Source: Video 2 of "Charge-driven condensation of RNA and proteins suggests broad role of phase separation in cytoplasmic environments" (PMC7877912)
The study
The authors ask whether compact RNAs and positively charged globular proteins can phase separate through overall charge alone, using simulations, theory and in vitro microscopy and spectroscopy.

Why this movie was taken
It follows a cell-free mixture of J345 RNA (a 47-nucleotide, roughly globular ribozyme RNA, 0.45 mM) and trypsin (0.35 mM, net charge about +6) over time. Left panel: confocal fluorescence of Cy3-labelled RNA, shown in red; only about 1 in 56 RNA molecules is labelled, so small RNA assemblies may be imaged incompletely. The protein is not labelled. Right panel: corresponding bright-field image. Nikon A1 confocal, 100x, diffraction-limited resolution about 260 nm. Playback is 25x real time, covering about 100 s; no clock or scale bar is visible in the frames supplied. The caption mentions two examples and is identical for Videos 2 and 3; the frames supplied show one pair of panels, so each file may hold one example.

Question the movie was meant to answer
How do the RNA-containing bodies in this mixture behave over time, in position, shape and relation to one another, and what does that suggest about their physical state?

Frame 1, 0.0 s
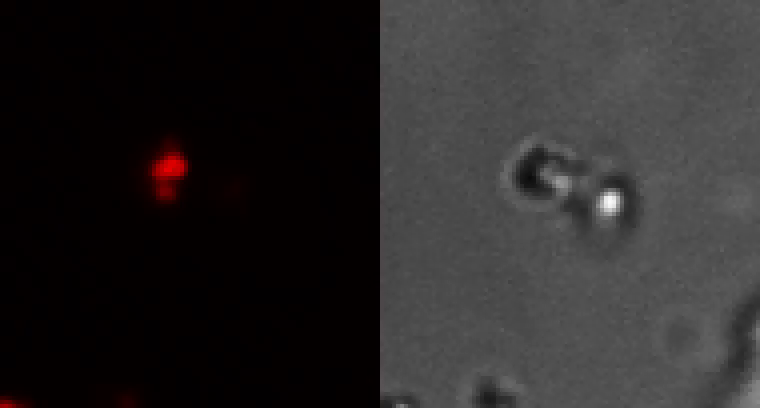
This cell-free mixture pairs J345, a compactly folded RNA whose 47 nucleotides give it roughly 46 negative phosphates, with trypsin, a globular protein carrying only about +6. Neither partner is a long flexible chain of the kind that builds many known condensates. Several trypsins could neutralise and bridge neighbouring RNAs, while released counterions add entropy, so a dense RNA-protein phase may separate from a dilute one. At these concentrations RNA charge exceeds trypsin charge about tenfold, so much of the RNA probably stays unneutralised in bulk. The experiment asks whether the bodies move, meet, fuse and round up like liquid, or stick and keep their shapes like solid aggregates.

Assembly has already happened. Cy3-RNA is concentrated in a small body with a bright lobe and a dimmer one, against nearly dark solution, and bright-field shows matching dense material. A refractile neighbour lies beside it, apparently touching, yet carries only a trace of Cy3. It may lie outside the confocal plane, hold little labelled RNA, or be mostly protein. Other RNA-containing bodies sit at the field edge, while a larger structure there shows no detectable Cy3. The uneven outline could mean incomplete fusion or a rigid cluster; one frame cannot decide, and the lobes are near the resolution limit.

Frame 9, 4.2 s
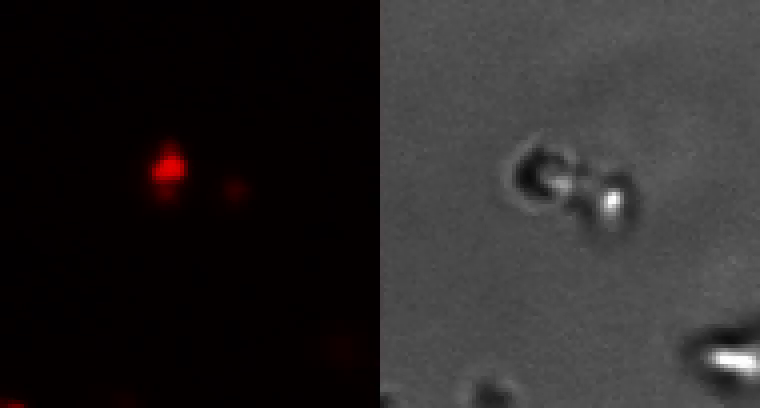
The two central bodies stay side by side without merging, while a much larger one moves and turns at the field edge. The pair's spacing hardly changes, so it is probably held at the glass or by adhesion between the bodies. Four seconds without fusion cannot separate a viscous liquid from a solid.

The refractile neighbour's Cy3 signal rises gradually and its bright-field spot narrows. It therefore does contain RNA, which makes the "mostly protein" reading less likely. It probably tilted or drifted into the confocal plane; RNA recruitment this fast seems less likely, though not excluded. The main body's dimmer lobe fades over the same period, which could also be tilting rather than coalescence.

The edge structure recedes, then an elongated, strongly refractile body enters by 4.2 s, perhaps the same one reoriented. It now carries a trace of Cy3. Such rapid movement of something so large suggests local flow or tumbling, with the central pair left behind.

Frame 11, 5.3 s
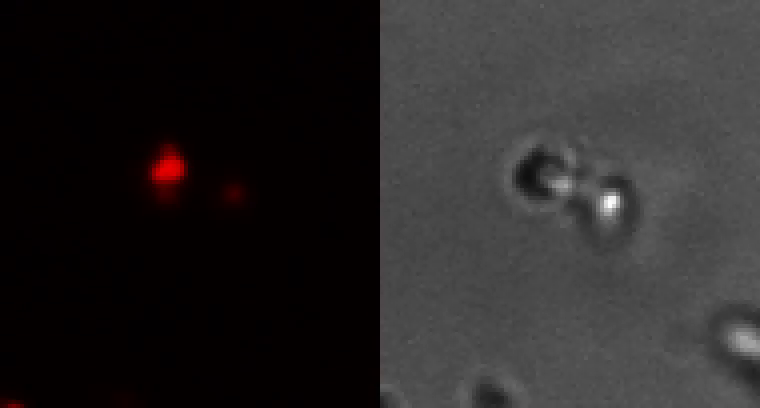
The large edge body keeps turning and moving through depth while the central pair stays put, so the pair still looks held by the glass or by contact. In about a second the edge body's elongated, highly refractile profile swings to a steeper angle, looks shorter and dims, and its trace of Cy3 disappears. Losing fluorescence and refractility together fits an elongated body tumbling partly out of the focal plane better than a liquid droplet rounding up or RNA leaving it. Because the body is cut off by the field edge, its true shape is uncertain, and rounding is not excluded.

The central bodies do not fuse. The refractile neighbour keeps its weak Cy3 signal and shifts only marginally, within the range of thermal jiggling. The main body's uneven outline also persists, so there is no visible relaxation toward a sphere. That fits a solid-like or very viscous RNA-protein phase, but the interval is too short to choose between them.

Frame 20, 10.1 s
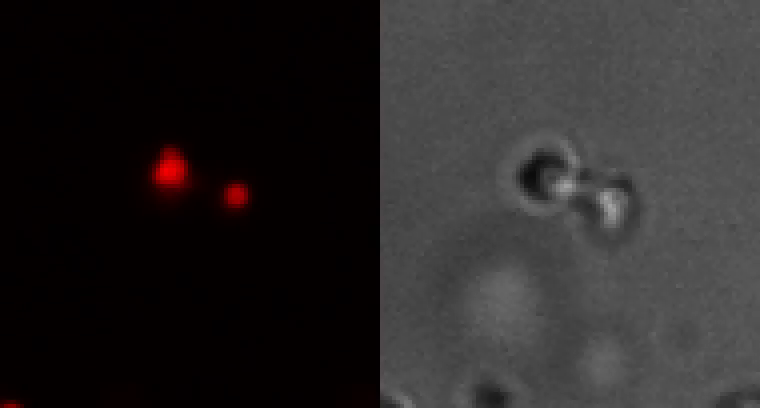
The central pair stays together as two RNA-containing bodies without merging, while free material drifts past. The neighbour's Cy3 signal climbs steadily from a trace to a compact, round spot, while its bright-field highlight dims and lengthens. Those paired changes fit a change in depth better than RNA recruitment: the body may settle or tilt, or the focal plane may drift. Drift probably contributes, because a small stationary body at the lower field edge has lost its faint Cy3 since the start while staying in place. The main body's Cy3 shows no matching loss, so RNA transfer from it is unsupported, though uptake from solution remains possible.

The neighbour therefore holds substantial RNA, which further weakens the "mostly protein" reading. A dark Cy3 gap still separates the two despite their bright-field contact: they adhere or sit very close, with no detectable labelled RNA bridge. The main body keeps its narrow upper projection, so relaxation toward a sphere remains absent.

The edge body leaves by about 7 s. A large, blurred body then drifts beneath the pair and gradually sharpens, with a smaller one nearby. Neither shows Cy3, as expected for bodies outside the confocal plane, so their RNA content is unknown. Their mobility beside the stationary pair strengthens the case that the pair is anchored.

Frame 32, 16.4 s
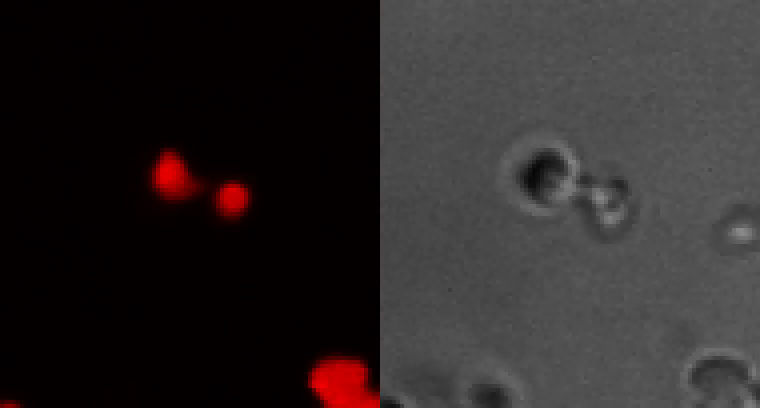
The RNA-trypsin pair exposes more of its RNA to the confocal plane without fusing, as settling, tilting or continued focus drift would each allow. The neighbour's Cy3 spot brightens and widens gradually, while a dim lobe emerges from the main body toward it. Bright-field highlights at both places weaken over the same period, as expected from a shift in depth; RNA recruitment or slow spreading toward contact remains possible, and the two Cy3 centres already lie slightly closer. The lobe refines the earlier reading of an empty gap: RNA-containing material occupies part of it, though no continuous Cy3 bridge is resolved. The main body keeps its narrow projection, so rounding is still absent.

A much larger, strongly Cy3-positive body enters at the lower field edge between about 15 and 16 s, too abruptly for local assembly. It shows that large mobile bodies can be RNA-rich. Its blunt, uneven outline could reflect a cluster or incomplete fusion, but the edge cuts it off. A smaller refractile body drifts past without detectable Cy3, probably out of plane.

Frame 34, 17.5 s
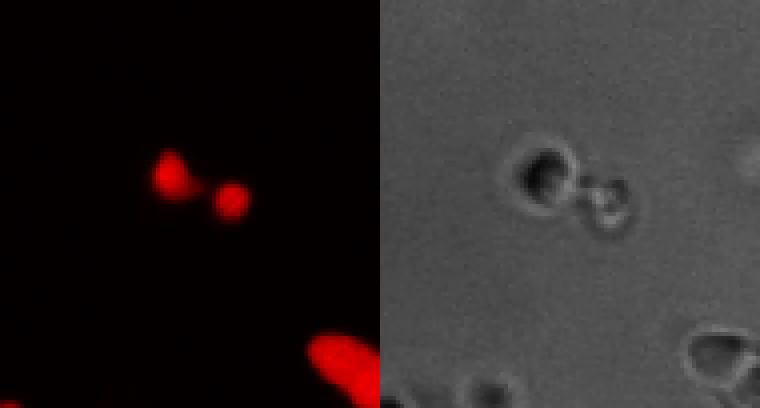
The large RNA-rich edge body gives the first hint of liquid-like behaviour, though rotation could produce the same change. At 16.4 s its Cy3 outline has two lobes with a notch between them. By 16.9 s the notch is gone, and by 17.5 s the body is a smooth, continuous, oblong profile. Surface tension could fill the neck between two merging droplets this fast if the RNA-trypsin phase had low viscosity. However, the body also shifts further into the field and appears to turn, its far end is cut off, and bright-field still shows a seam between two rounded parts. Two adherent bodies tumbling into line, with the seam blurred in Cy3, therefore remain possible. Further rounding would favour fusion.

The central pair remains anchored and unfused, its narrow projection and dim lobe intact. The neighbour's Cy3 spot widens slightly, consistent with continued settling, while the small refractile body drifts away and blurs.

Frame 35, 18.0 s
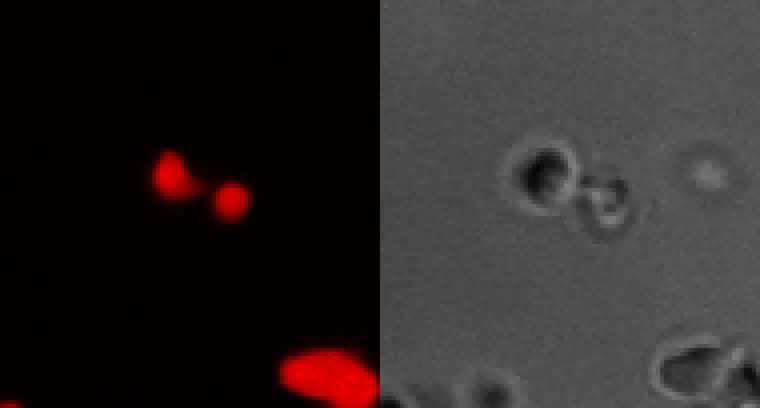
The large RNA-rich body travels and turns as one unit, probably carried by flow, without the further rounding that would have supported fusion. Its blunt end advances into the field and its long axis swings closer to horizontal, yet its Cy3 profile stays oblong with a slight shoulder, and bright-field still shows a seam between two parts. That weakens the earlier liquid-like hint: the lost notch now fits two adherent bodies changing orientation at least as well as merging droplets. Slow coalescence remains possible, especially with the far part still near the field edge.

A small blurred refractile body moves inward by a similar distance in nearly the same direction. Such shared motion favours local flow over independent diffusion. It shows no Cy3, probably because it lies outside the confocal plane.

The central pair resists this drift and remains unfused, its projection and dim lobe unchanged, reinforcing the reading that it is anchored.

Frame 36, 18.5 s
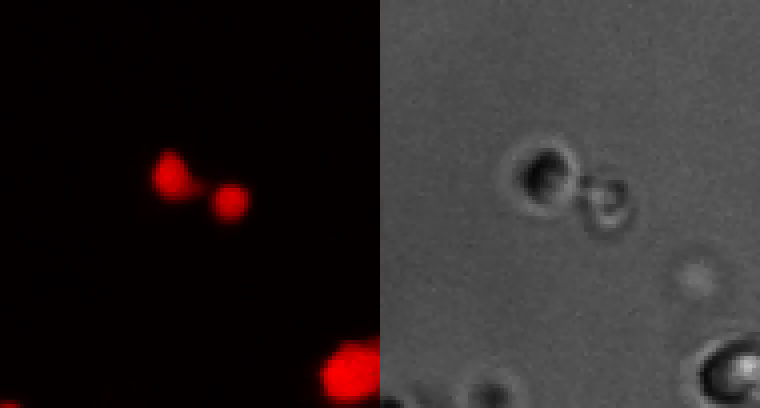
The large RNA-rich body probably tumbles as a joined pair rather than fusing. In half a second it backs toward the field edge and its long axis swings the other way. Its Cy3 outline now shows a rounded lobe with a shallow notch leading to a second part cut off by the edge. A notch that vanishes and then returns fits two adherent bodies changing orientation, and further weakens the earlier fusion hint. The bright-field seam is replaced by a bright centre inside a dark rim, more likely a change in tilt or depth than true rounding, though the hidden portion leaves this open.

The small refractile body, if it is the same one, now travels along the field edge toward the large body, while the large one moves outward. That divergence corrects the earlier shared-drift reading: flow must be uneven, differ with depth, or be mixed with independent motion.

The central pair stays anchored, unfused and unchanged in outline.

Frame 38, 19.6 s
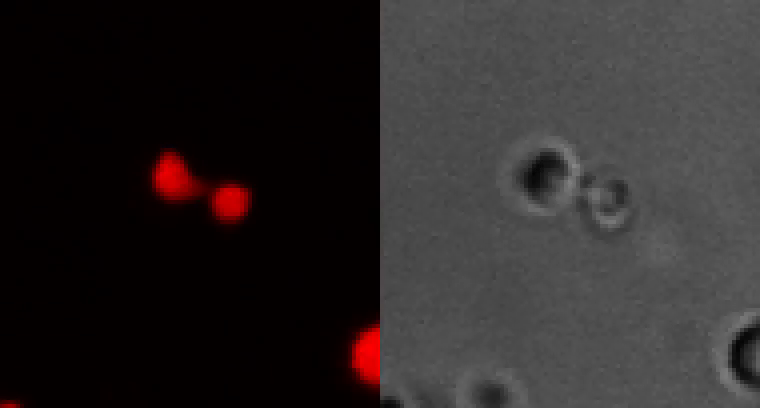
The large RNA-rich body keeps turning as it drifts out of the field, presenting a smooth, rounded end. By 19.0 s the notch is again absent from its Cy3 outline, while bright-field still shows uneven internal structure; by 19.6 s only a curved cap with a clean dark rim remains. A joined pair seen nearly end-on would look like this, so the loss of the notch does not establish fusion. The smooth curvature hints that surface tension may have shaped the individual lobes, even if they no longer coalesce quickly, but a cut-off cap cannot show whether the whole body is round.

The small refractile body moves toward the central pair by 19.0 s, then nearly fades in place, probably by sinking or rising out of focus rather than dissolving. It shows no Cy3 and does not visibly join the pair.

The pair stays anchored and unfused, its projection and dim lobe intact, which still fits arrested or very slow relaxation.

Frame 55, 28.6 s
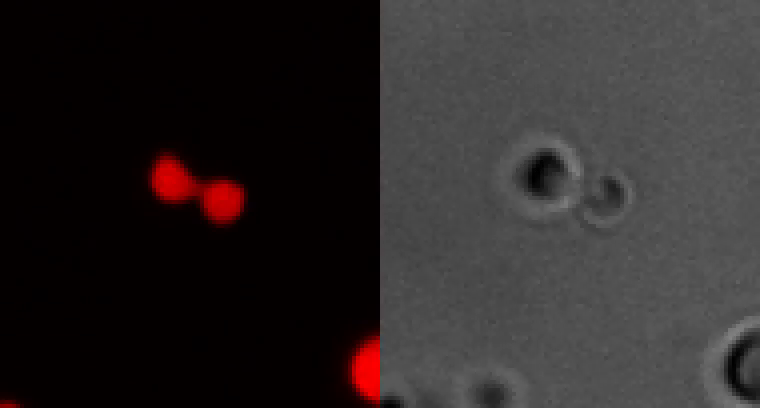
The central RNA-trypsin bodies now look joined by a neck, the strongest sign so far of contact that could lead to fusion. Over nine seconds, the main body's dim lobe brightens and the neighbour's Cy3 profile widens and shifts toward it. The weakest Cy3 between them rises from about a quarter to more than half of the bodies' own signal, and their Cy3 centres come about 14% closer. Surface tension could slowly draw viscous material into such a neck. However, the approach is less obvious in bright-field, and the neighbour's internal highlight fades, so a continued shift in depth could expose an existing junction. Optical blur could also bridge a sub-resolution gap. The pair has not become one round body, although the main body's projection looks slightly blunter.

The large RNA-rich body did not continue out of the field as I suggested. After a small shift it stays almost still, its visible cap smooth, probably resting on glass or held by something outside view. The small refractile body fades from view, probably leaving focus.

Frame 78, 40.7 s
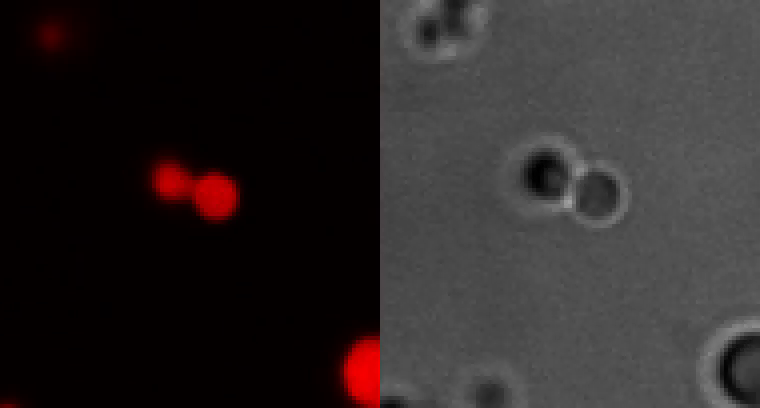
The neighbour is drawn steadily closer to the main body, yet the two RNA-trypsin bodies remain distinct. Their Cy3 centres close by about 15% at a nearly constant pace, bright-field shows the same approach, and the Cy3 neck strengthens to about three quarters of the bodies' own signal. Capillary pull through a viscous neck would produce this gradual approach, though a neighbour rolling around an adhesive contact is not excluded. The neighbour also becomes a wider Cy3 disc with a crisp, round bright-field rim, at least partly by coming into focus. The waist persists, so coalescence is not established.

The main body's bright-field outline changes from slightly oblong to nearly circular, and its Cy3 projection disappears, as expected if surface tension is rounding it. Its Cy3 also dims and narrows while its bright-field size barely changes. It is therefore probably leaving the confocal plane rather than passing RNA to its neighbour, and that change in depth could contribute to the apparent rounding.

By 38.6 s a cluster of several rounded, Cy3-rich lobes has entered at the field edge. It stops there by 39.7 s with its fluorescence nearly lost, probably because it settles on the glass outside the confocal plane. Its unmerged lobes suggest bodies rounded individually by surface tension, then joined by adhesion with slow or arrested fusion.

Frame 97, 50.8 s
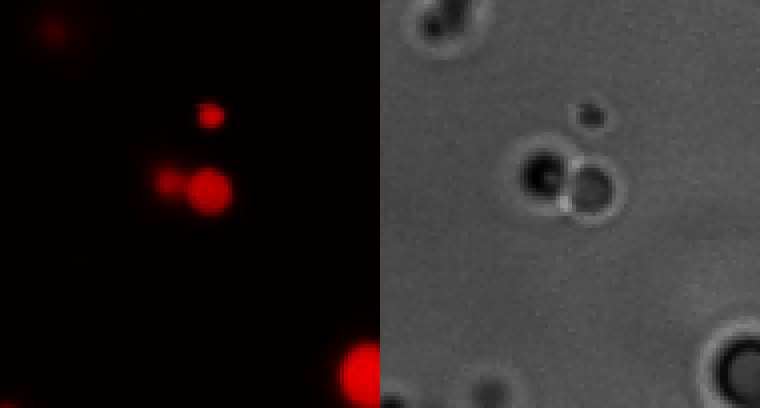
The RNA-trypsin pair keeps tightening without yet becoming one body. The neighbour advances toward the main body at nearly the same pace as before, bringing their centres about 12% closer in Cy3 with a matching shift in bright-field, while the line joining them tilts slightly. The bright-field waist becomes a little shallower and the neighbour turns slightly oval. Such continuous tightening along the shared axis favours a viscous neck filling under surface tension. A neighbour rolling around an adhesive contact and partly overlapping the main body in projection remains possible. The main body's Cy3 fades steadily while its bright-field size hardly changes, and an unconnected body at the lower edge dims too, supporting focus drift, perhaps with bleaching, over RNA transfer.

A small RNA-rich body appears by 47.6 s. If the later sightings are the same body, it crosses several of its own diameters between frames and ends near the neighbour, without visible contact. Its ragged outline at 49.2 s could be a real cluster or motion during the scan.

The lobed cluster at the field edge begins to merge. Its lobes stay in place, but the deep notch between them fills, leaving a peanut-like body by about 50 s. Slow liquid relaxation explains this better than turning of a rigid cluster, although the edge cuts it off and changing depth could soften the notch.

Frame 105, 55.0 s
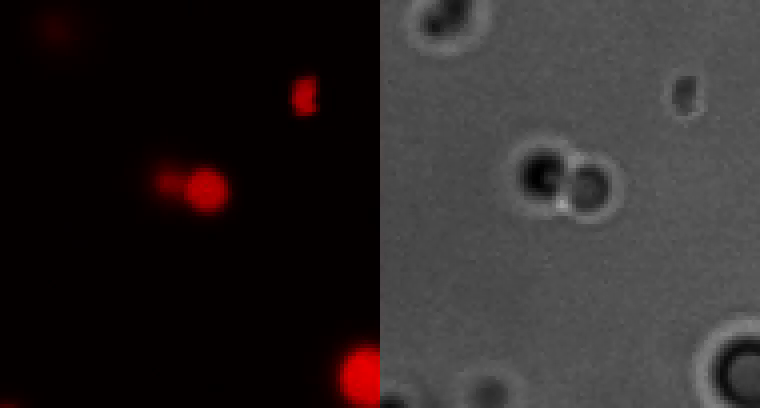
The small RNA-rich body tumbles away from the central pair without sticking to it, and it now looks like a real cluster rather than a sphere distorted by motion during the scan. It is nearly round at 50.8 s, elongated by 52.9 s and notched by 55.0 s, and bright-field shows matching elongation in the last two frames. Two or more adherent parts seen from changing angles would explain this, since a low-viscosity droplet this small should round up quickly. Its Cy3 nearly vanishes at 54.5 s while bright-field still shows a distinct body, then returns half a second later, which fits a brief excursion out of the confocal plane rather than RNA loss. It moves outward, then partly back, so thermal motion probably adds to any flow.

The pair tightens slightly further: the neighbour stays nearly round, the waist persists and the main body's Cy3 fades. The large edge body stays still. The lobed cluster keeps shortening into a smoother, peanut-like body, so at least some clusters relax over seconds. Slow fusion now fits the stationary bodies better than arrested adhesion.

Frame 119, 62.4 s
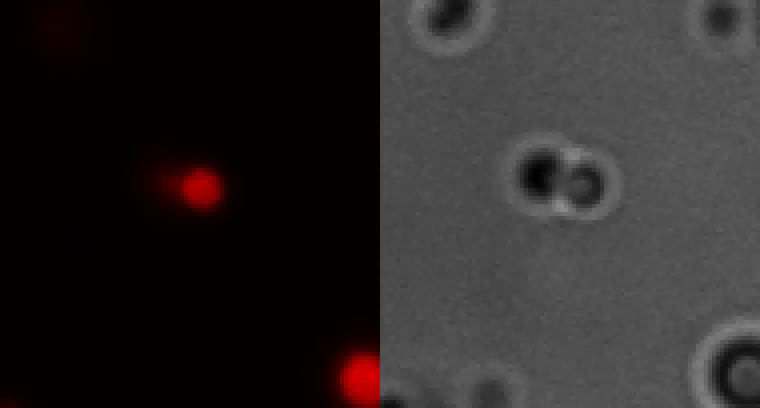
The RNA-trypsin pair continues to draw together, now more compellingly as slow coalescence. The centres come about 13% closer, the bright-field waist grows shallower and the two dark profiles meet in one continuous outline from about 60 s. Rolling or tilting with overlap in projection is not excluded. Much of the fluorescence change, however, is a shift in focal depth. The main body's Cy3 fades to a faint shoulder and the neighbour's disc narrows slightly. The distant edge body also narrows and softens in Cy3, and both it and the neighbour develop a brighter bright-field centre inside a darker ring. Changes shared by separate bodies favour focus drift over RNA loss or shrinkage; bleaching may add to the dimming but would not explain the bright-field changes.

The lobed cluster at the field edge loses most of its remaining notch and becomes a short oval, which supports liquid relaxation in a second place.

The small RNA-rich cluster turns again and briefly leaves view at 56.6 s. Half a second later an elongated body of similar size, with a bare trace of Cy3, lies at the far edge. It stops there as a round profile without detectable Cy3 by 57.7 s. It is probably the same cluster settling on the glass outside the confocal plane. Its rounder outline could reflect relaxation, orientation or defocus.

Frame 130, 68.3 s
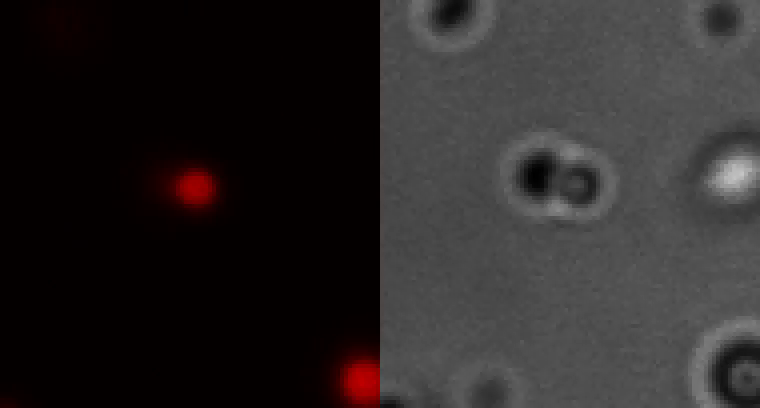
A new RNA-containing cluster tumbles past the central pair without joining it. It enters by about 64 s with an irregular, branched refractile core, looks bent at 65.6 s, becomes compact at 66.1 s, then lengthens again by 68.3 s. A droplet rounding up should not re-elongate, so several adherent parts turning and changing depth fit better, although the field edge cuts the cluster off at times. Its brief trace of Cy3 at 65.6 s suggests that it only grazes the confocal plane. Its bright core contrasts with the dark profiles of the stationary bodies, probably because it lies on the other side of focus. That would fit mobile material in solution and anchored bodies on the glass.

The anchored pair keeps a visible waist but continues to coalesce slowly: its combined dark outline shortens by about 7%, and the waist becomes shallower. The neighbour's Cy3 dims and narrows while its bright-field rim persists, and the large edge body also dims slightly, consistent with continuing focus drift, perhaps with bleaching. The former lobed cluster stays a compact oval, so recently arrived clusters such as the one tumbling past could still be liquid but not yet relaxed.

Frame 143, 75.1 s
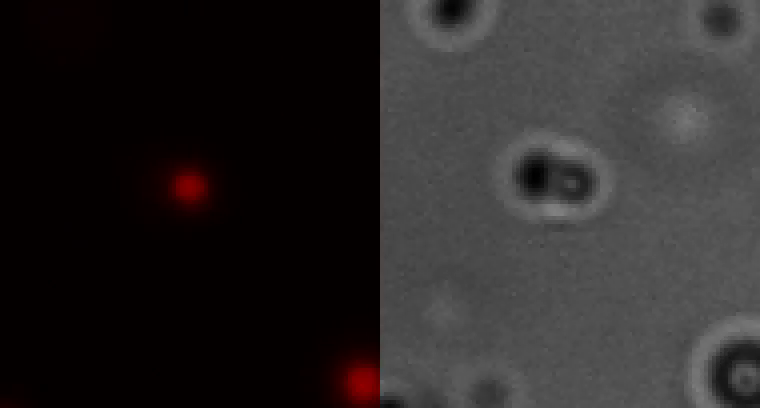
The central RNA-trypsin pair keeps compacting slowly, mostly because the neighbour moves toward the main body, which barely shifts. The neighbour's centre advances in both Cy3 and bright-field, the combined dark outline shortens by about 6%, and the waist becomes shallower, so the shared outline looks more oblong. A viscous neck drawn in by surface tension would do this over many seconds, and slow coalescence is now the better reading. The two dark profiles remain distinguishable and the neighbour does not visibly broaden, so a contribution from rolling, with more overlap in projection, is not excluded.

The neighbour's Cy3 continues to dim and narrow, and the large edge body also dims, again favouring focus drift or bleaching over RNA loss. The former lobed cluster now shows one smooth, rounded cap.

The tumbling cluster leaves by 70.4 s. A small, faint body comes close to the pair by 72.0 s, then moves away without joining it, so such near encounters do not always lead to capture. A blurred body then drifts in from the far edge, perhaps the same cluster returning at another depth. Neither shows detectable Cy3.

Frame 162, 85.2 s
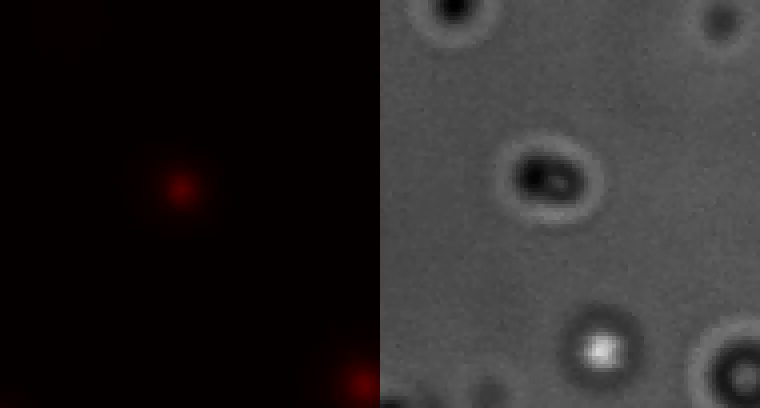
The central RNA-trypsin pair is now very probably coalescing as viscous liquid. The neighbour keeps moving into the main body, the combined dark profile shortens by about 16%, and by 83.6-85.2 s the waist has filled to leave a nearly smooth oval. Surface tension would drive this by reducing exposed surface, while multivalent RNA-protein contacts slow the flow. Other anchored bodies keep their bright-field outlines, so focus drift alone explains this poorly. Two internal centres remain and the oval has widened only slightly, so overlap in depth is not excluded and fusion is incomplete.

Cy3 dims in both the pair and the large edge body, again fitting focus drift or bleaching rather than RNA loss.

A blurred mobile body, probably one tracked throughout, reaches the neighbour's side by 78.3 s, overlaps the pair's border at 80.4-82.0 s, then moves away and sharpens. A second blurred body passes the other side of the pair and leaves by about 83 s. Both probably pass at another depth, so their failure to join says little about stickiness.

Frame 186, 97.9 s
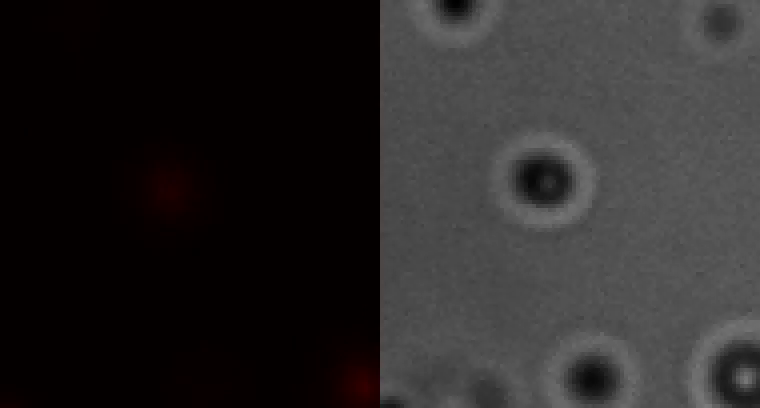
The RNA-trypsin pair relaxes into what looks like one nearly round body, best explained by viscous liquid droplets nearing the end of their coalescence. In bright-field the combined dark profile shortens while it widens by about 10%, so its length-to-width ratio falls from about 1.5 to 1.2, and by 97.9 s two dark centres have become one with a single, slightly off-centre highlight. The final diameter, about 17% greater than the main body's alone, is what two spheres of the partners' earlier sizes should give if their volumes add. One partner simply hiding above the other would not widen the profile, so overlap in depth is now unlikely, though defocus limits the precision of these sizes. Joining and rounding have taken about 70 s since the neck appeared, so strong RNA-protein contacts probably make flow slow relative to surface tension.

A mobile body passes from a bright to a dark bright-field centre, flaring in Cy3 at 90.5-91.0 s and losing the signal by about 92 s, then stays put as a round profile. It is therefore RNA-rich and probably crosses the confocal plane to settle on the glass. Its flare is about as bright as the pair's Cy3 was at its best, so illumination has not failed. Depth alone can thus hide RNA, and the merged pair's near-vanished Cy3 need not mean RNA loss, though bleaching of long-resident bodies may contribute.

